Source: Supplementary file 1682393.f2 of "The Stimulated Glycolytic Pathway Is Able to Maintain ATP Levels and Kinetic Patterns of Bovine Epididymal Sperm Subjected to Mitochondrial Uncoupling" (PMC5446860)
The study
The authors take sperm from the cauda of bovine epididymides, treat them with the mitochondrial uncoupler FCCP with or without 5 mM glucose (to stimulate glycolysis), and measure mitochondrial depolarization, ATP, sperm movement and reactive oxygen species.

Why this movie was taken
The file has no caption and the text does not describe it, so its content is unsure. The frames seen are title cards only. It may show the TMRE experiment: sperm attached to polylysine-coated coverslips, loaded with TMRE (a mitochondrial dye that reports membrane potential), recorded by fluorescence microscopy for 30 s at baseline and then perfused with FCCP (0.3 to 100 µM). It may instead show sperm motility recordings with FCCP (0.1 to 3 µM), with or without glucose. Any panel layout, the frame interval and the scale are not known. Text cards are not data.

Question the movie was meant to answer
Probably, does FCCP treatment change the mitochondrial TMRE signal or, if these are motility recordings, the movement of the sperm, and does glucose make any difference?

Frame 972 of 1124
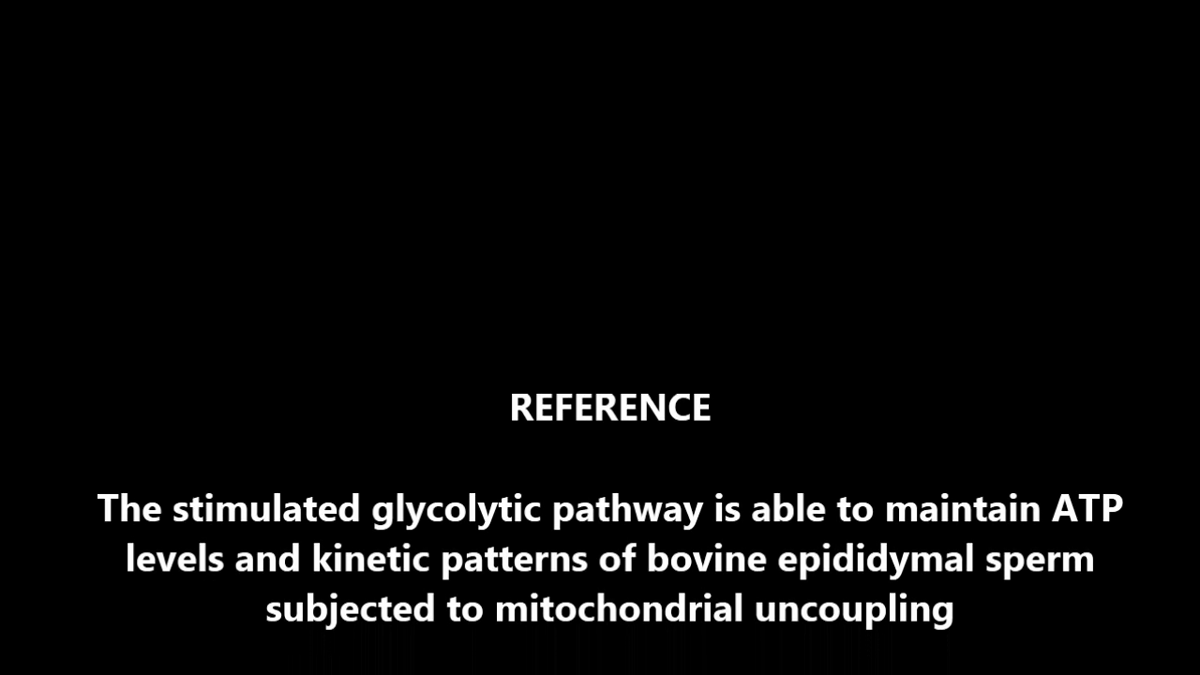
Bovine sperm from the cauda epididymis lose the membrane potential of their midpiece mitochondria as FCCP reaches them, in three recordings titled mitochondrial depolarization, at 10, 30 and 60 µM. The signal is probably TMRE, a cation that polarized mitochondria hold: it starts concentrated in the midpiece, where the mitochondrial sheath lies, and is weak in the head. FCCP carries protons back across the inner mitochondrial membrane, so the dye is no longer retained and respiration no longer drives ATP synthase, which may even reverse and consume ATP.

By the clocks in the recordings, midpieces hold their TMRE almost steady for about 25 to 37 s, so bleaching alone cannot explain the fall that follows. On the display scale, the midpiece signal ends near 40% of its start at 10 µM (two well-framed cells), near 20% at 30 µM (mean of five) and near 5% at 60 µM (mean of eight). At 10 µM the heads of those two sperm brighten two- to two-and-a-half-fold as their midpieces fade, which fits dye leaving the mitochondria for the rest of the cell; TMRM, a close relative, moves into the cytosol this way in neurons given FCCP (PMC3587568). These are single fields from two days, in pseudocolour and without a vehicle control, so the dose order is suggestive only.

The same two tethered sperm first beat so fast that each image blurs the midpiece into a fan. The fans then narrow from about 40° and 57° to about 16° and 19°, close to a still tail, around the time the dye begins to leave. Dyneins short of ATP would do this, but acidification by FCCP or the perfusion itself could too. One sperm at 30 µM still sweeps a narrower arc about half a minute after its midpiece began to fade. No title mentions glucose, so these recordings do not test rescue by glycolysis. The card now on view only states the authors' conclusion that stimulated glycolysis maintains ATP and kinetic patterns during uncoupling.

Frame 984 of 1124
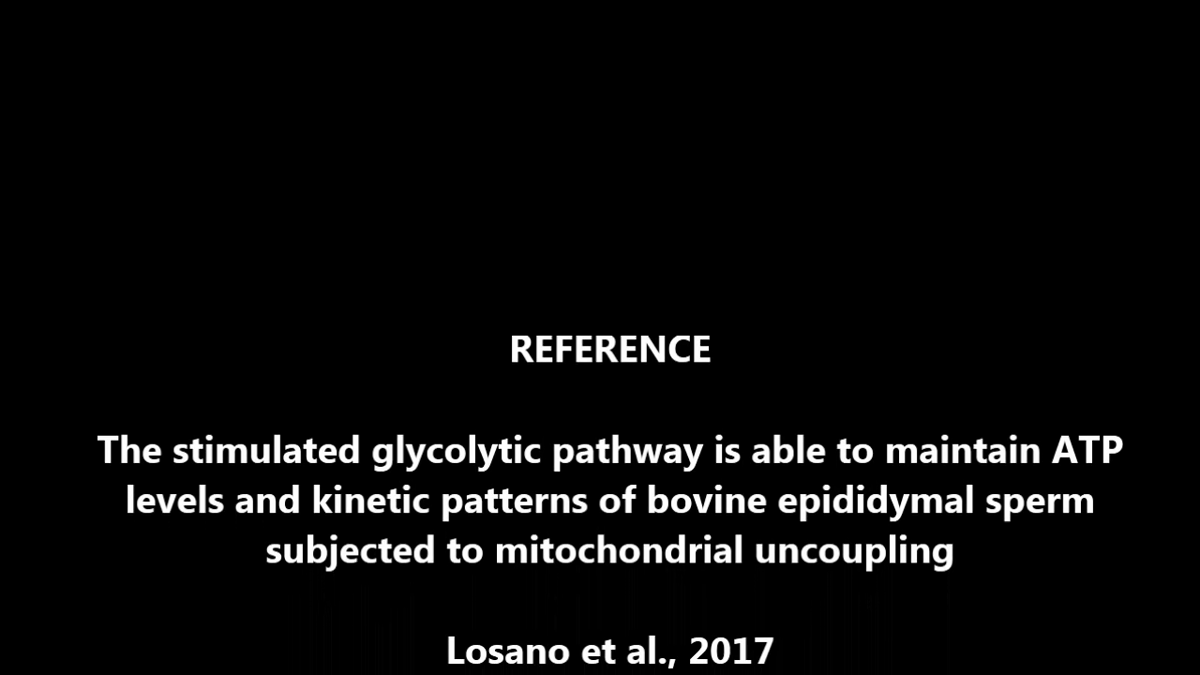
The sperm are no longer in view: only the scrolling reference card is shown, now adding the citation Losano et al., 2017, so neither midpiece membrane potential nor flagellar beating can be followed in this interval. The absence of cells here is not a further loss of TMRE or an arrest of motility; it adds nothing to the depolarization already recorded.

The card's wording pairs ATP with "kinetic patterns", which are motility measures, so the authors' argument rests on the flagellum's dyneins staying fuelled while the mitochondria are uncoupled. If that holds, glucose would not need to restore the proton gradient: glycolytic ATP could sustain beating even in sperm whose midpieces stay depolarized. In other work on mouse, bovine and human sperm, motility did survive mitochondrial inhibition when glucose was available (reviewed in PMC8145012). Membrane potential and movement would then separate, so recordings of TMRE, with beating seen only in a few tethered cells and no stated glucose condition, cannot test the whole claim. That is reasoning from known sperm metabolism, not something these frames show.

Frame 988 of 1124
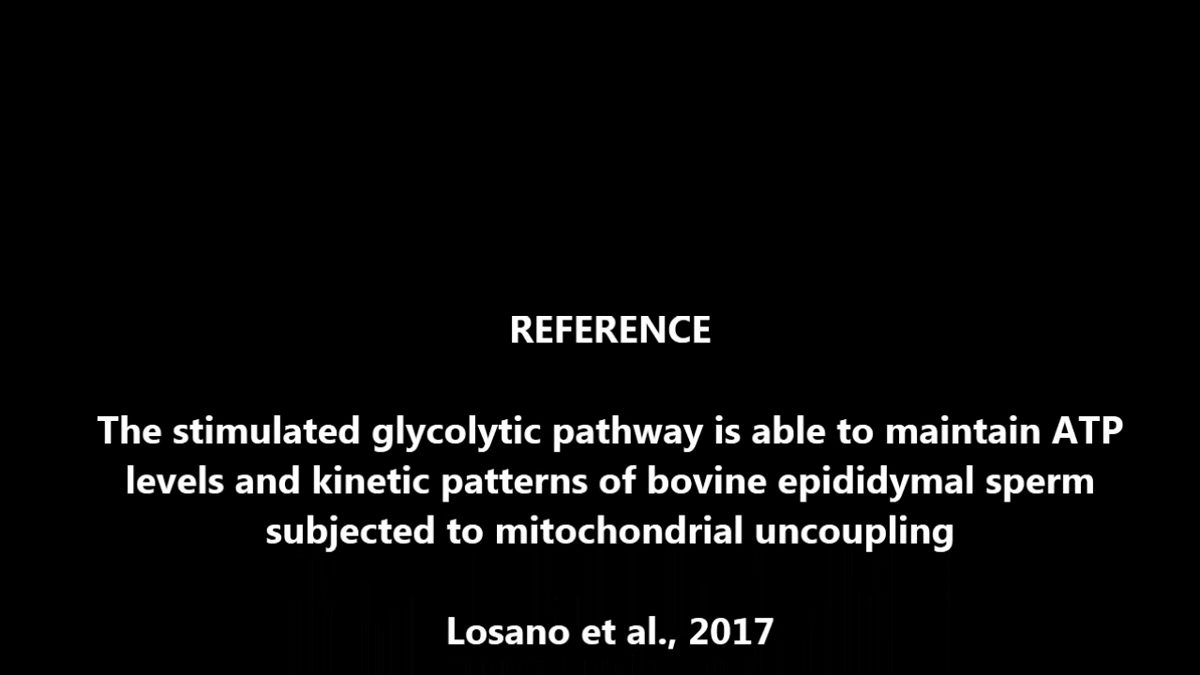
The sperm are still out of view, so this interval adds nothing to the depolarization recorded earlier: only the same reference text scrolls on, with no midpiece to score for TMRE and no flagellum to score for beating. Its movement is that of a title card and says nothing about motility, and the effect of glucose becomes no clearer.

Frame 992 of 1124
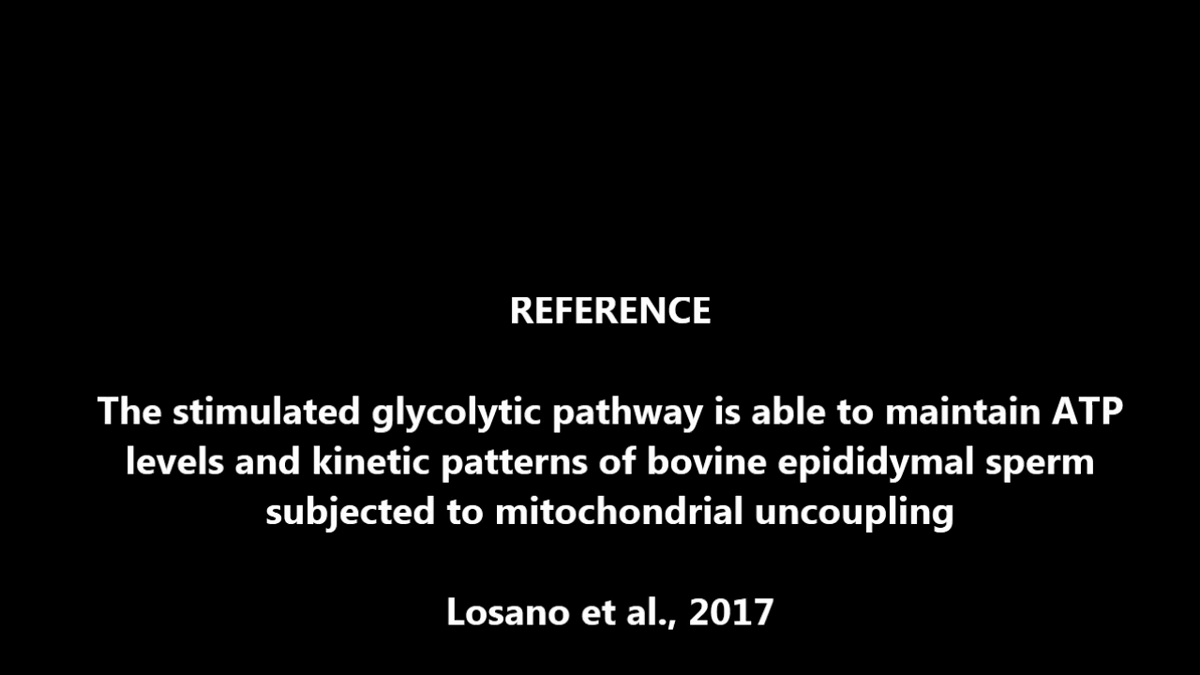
The sperm remain out of view: the same reference card simply scrolls on, with no cells, TMRE signal or flagellar movement, so this interval adds nothing about how uncoupled sperm behave or whether glucose helps them. The authors' statement that glycolysis keeps ATP and movement going is still only a claim on the card, neither supported nor weakened in this interval.

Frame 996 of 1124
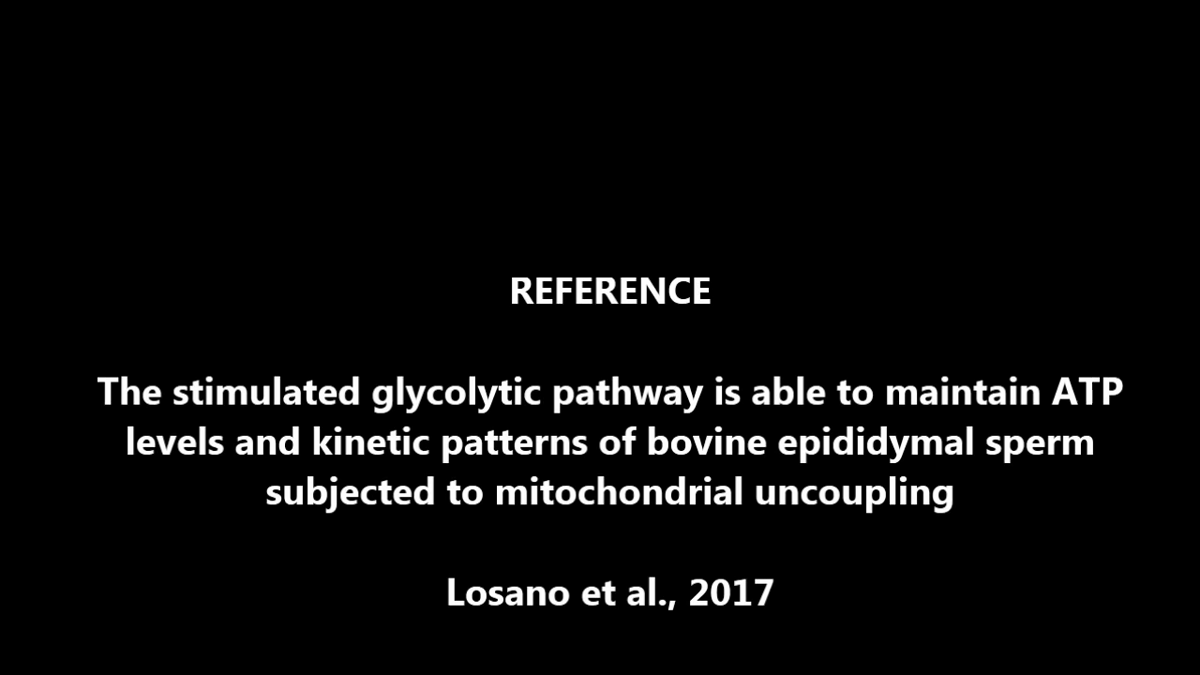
The sperm are still out of view, so nothing about their midpiece membrane potential, ATP supply or flagellar beating can be read from this interval; the only thing that moves is the unchanged reference text as it scrolls. The loss of midpiece TMRE under FCCP was recorded earlier, but any rescue by glucose stays as open as before, and the card's statement remains the authors' conclusion rather than something this part of the movie demonstrates.

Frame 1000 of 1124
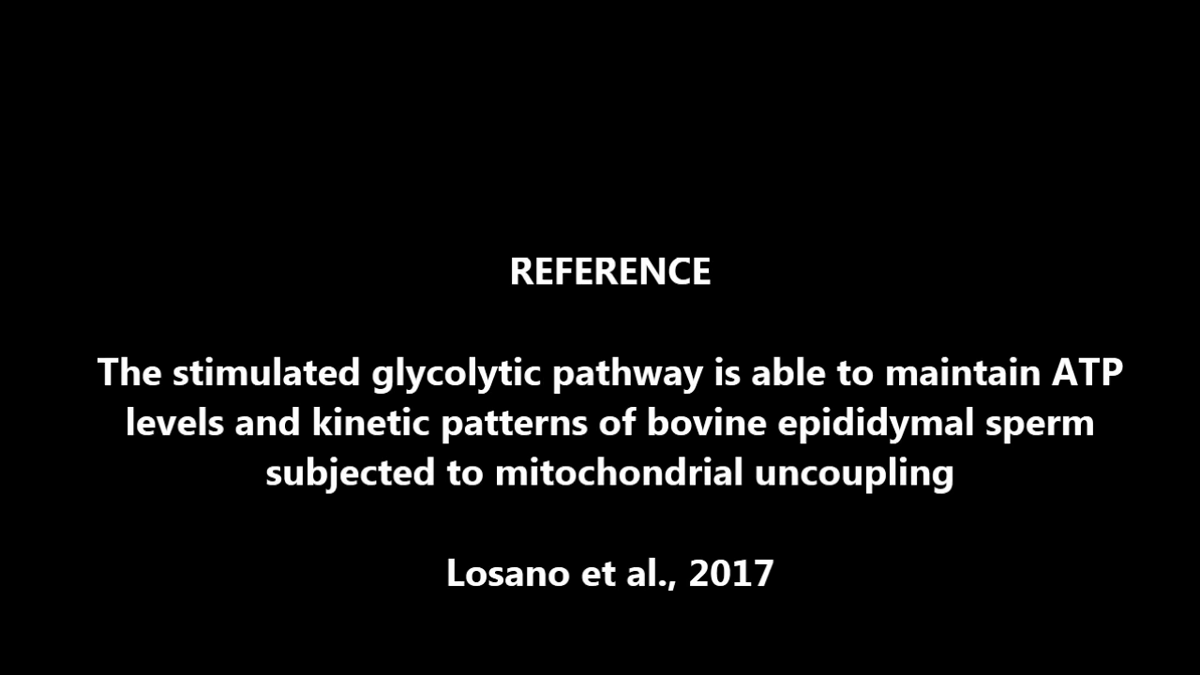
The sperm are still not in view, so neither their midpiece membrane potential nor their flagellar beating can be followed here; the same reference text scrolls on with nothing added. This interval therefore gives no evidence for or against glycolytic ATP sustaining movement in FCCP-treated sperm, and that remains the authors' stated conclusion.

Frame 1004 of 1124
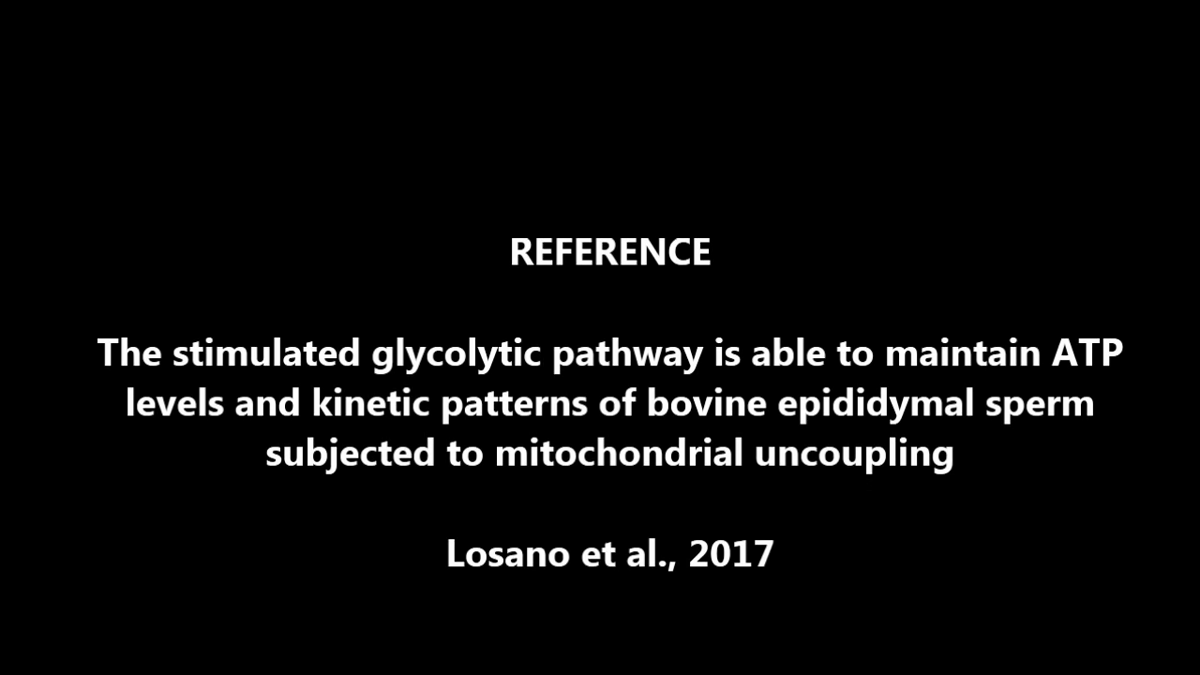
The sperm are still not in view, so this interval shows nothing of their midpiece membrane potential, ATP supply or flagellar beating; only the same reference text scrolls on. Whether glucose-fuelled glycolysis keeps uncoupled sperm moving therefore remains the authors' stated conclusion, and these frames neither support nor weaken it.

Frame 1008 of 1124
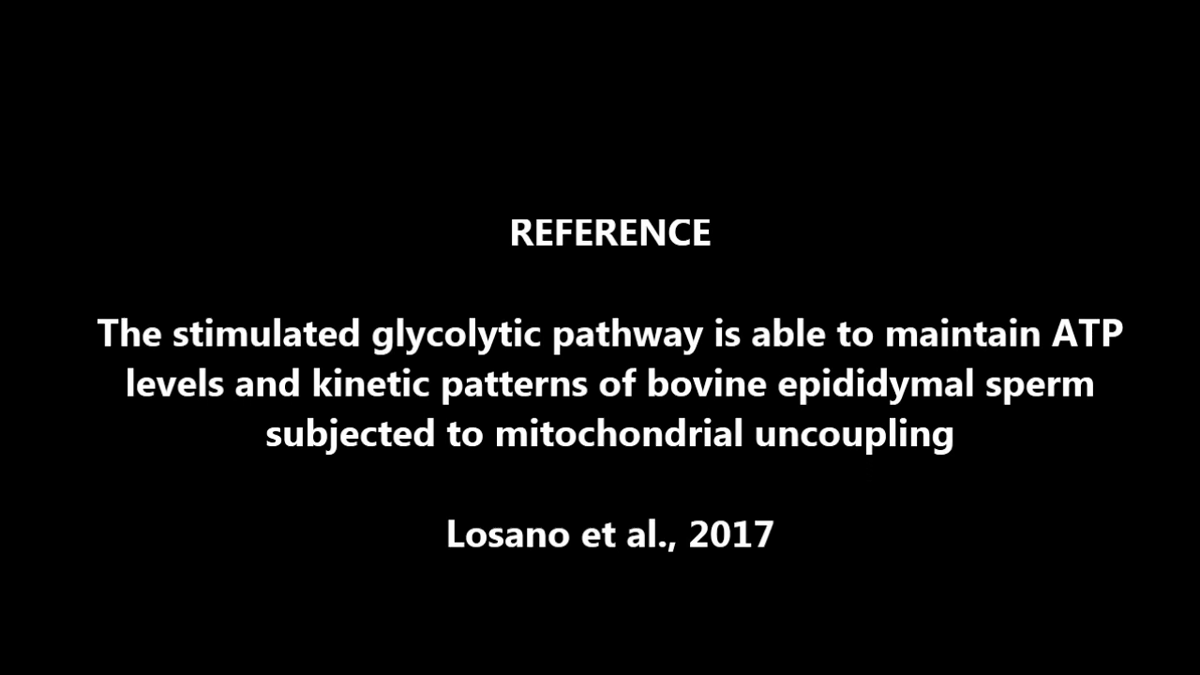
The sperm remain out of view, with only the unchanged reference text scrolling on, so this interval gives no reading of midpiece membrane potential, ATP supply or flagellar beating. Earlier recordings showed the midpieces depolarizing in FCCP, but whether glucose-fuelled glycolysis keeps their dyneins working is still a conclusion stated by the authors, not tested by these frames.

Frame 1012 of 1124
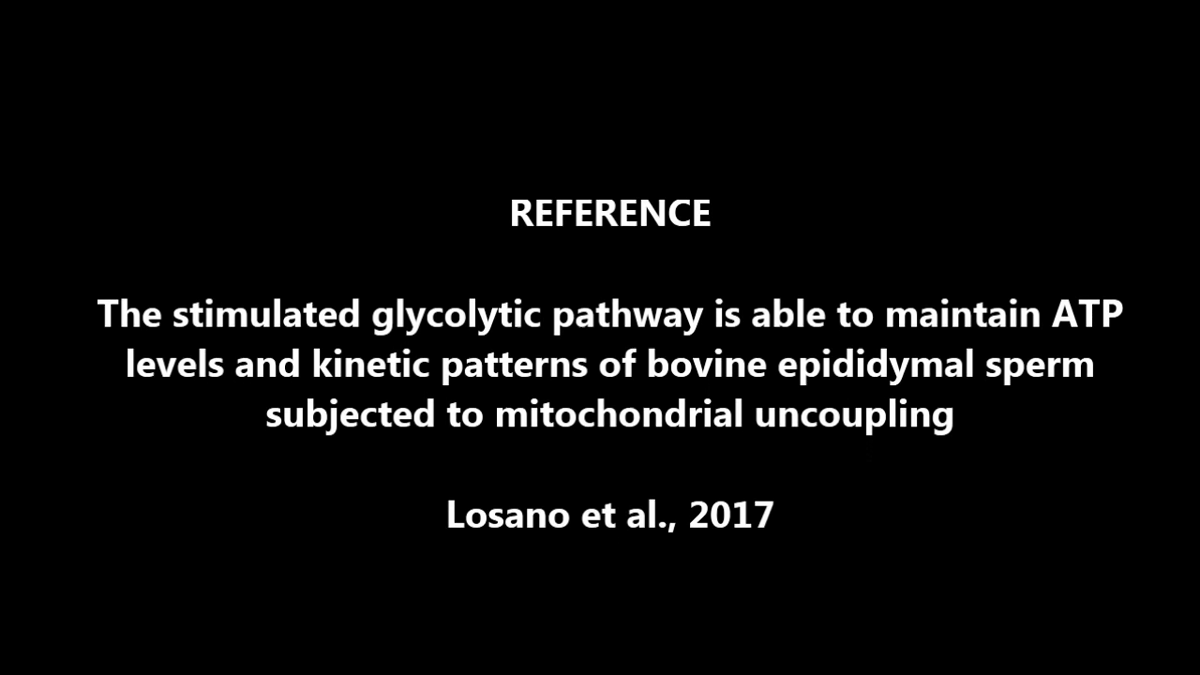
The sperm are still not in view: only the same reference text scrolls on, so this interval shows nothing of their midpiece membrane potential, ATP supply or flagellar beating. Whether glycolytic ATP keeps the dyneins of FCCP-treated sperm working remains the authors' stated conclusion, neither supported nor weakened here.

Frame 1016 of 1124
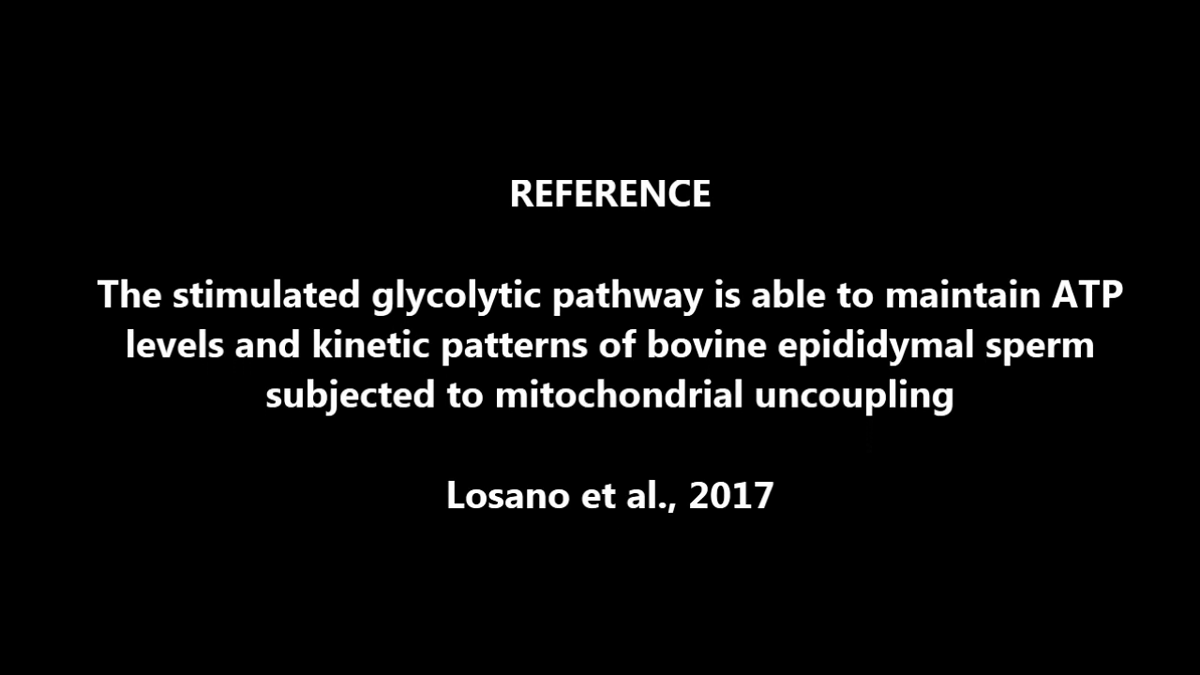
The sperm are still out of view: the same reference text scrolls on with no cells behind it, so this interval shows nothing of their midpiece membrane potential, ATP supply or flagellar beating. Whether glycolytic ATP keeps FCCP-treated sperm moving stays the authors' stated conclusion, and these frames cannot test it.

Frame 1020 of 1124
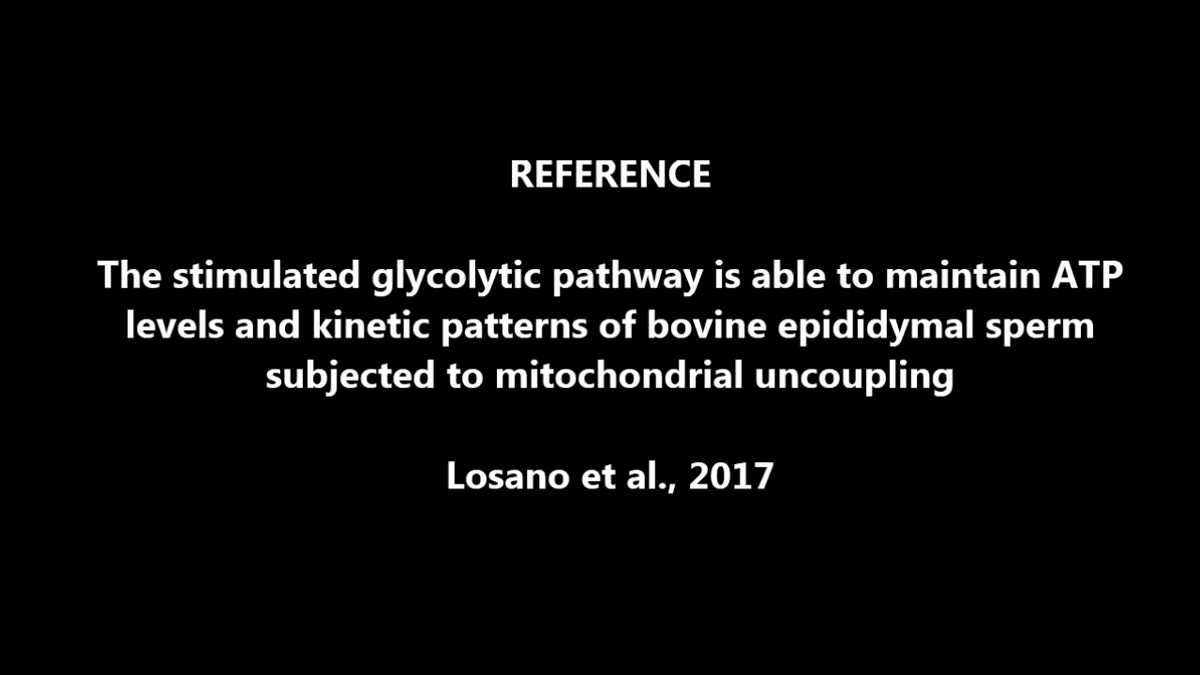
The sperm remain out of view while the same reference text scrolls on, so this interval gives no reading of midpiece membrane potential, ATP supply or flagellar beating. The idea that glycolytic ATP keeps FCCP-treated sperm moving is still only the authors' stated conclusion, and nothing filmed here supports or weakens it.

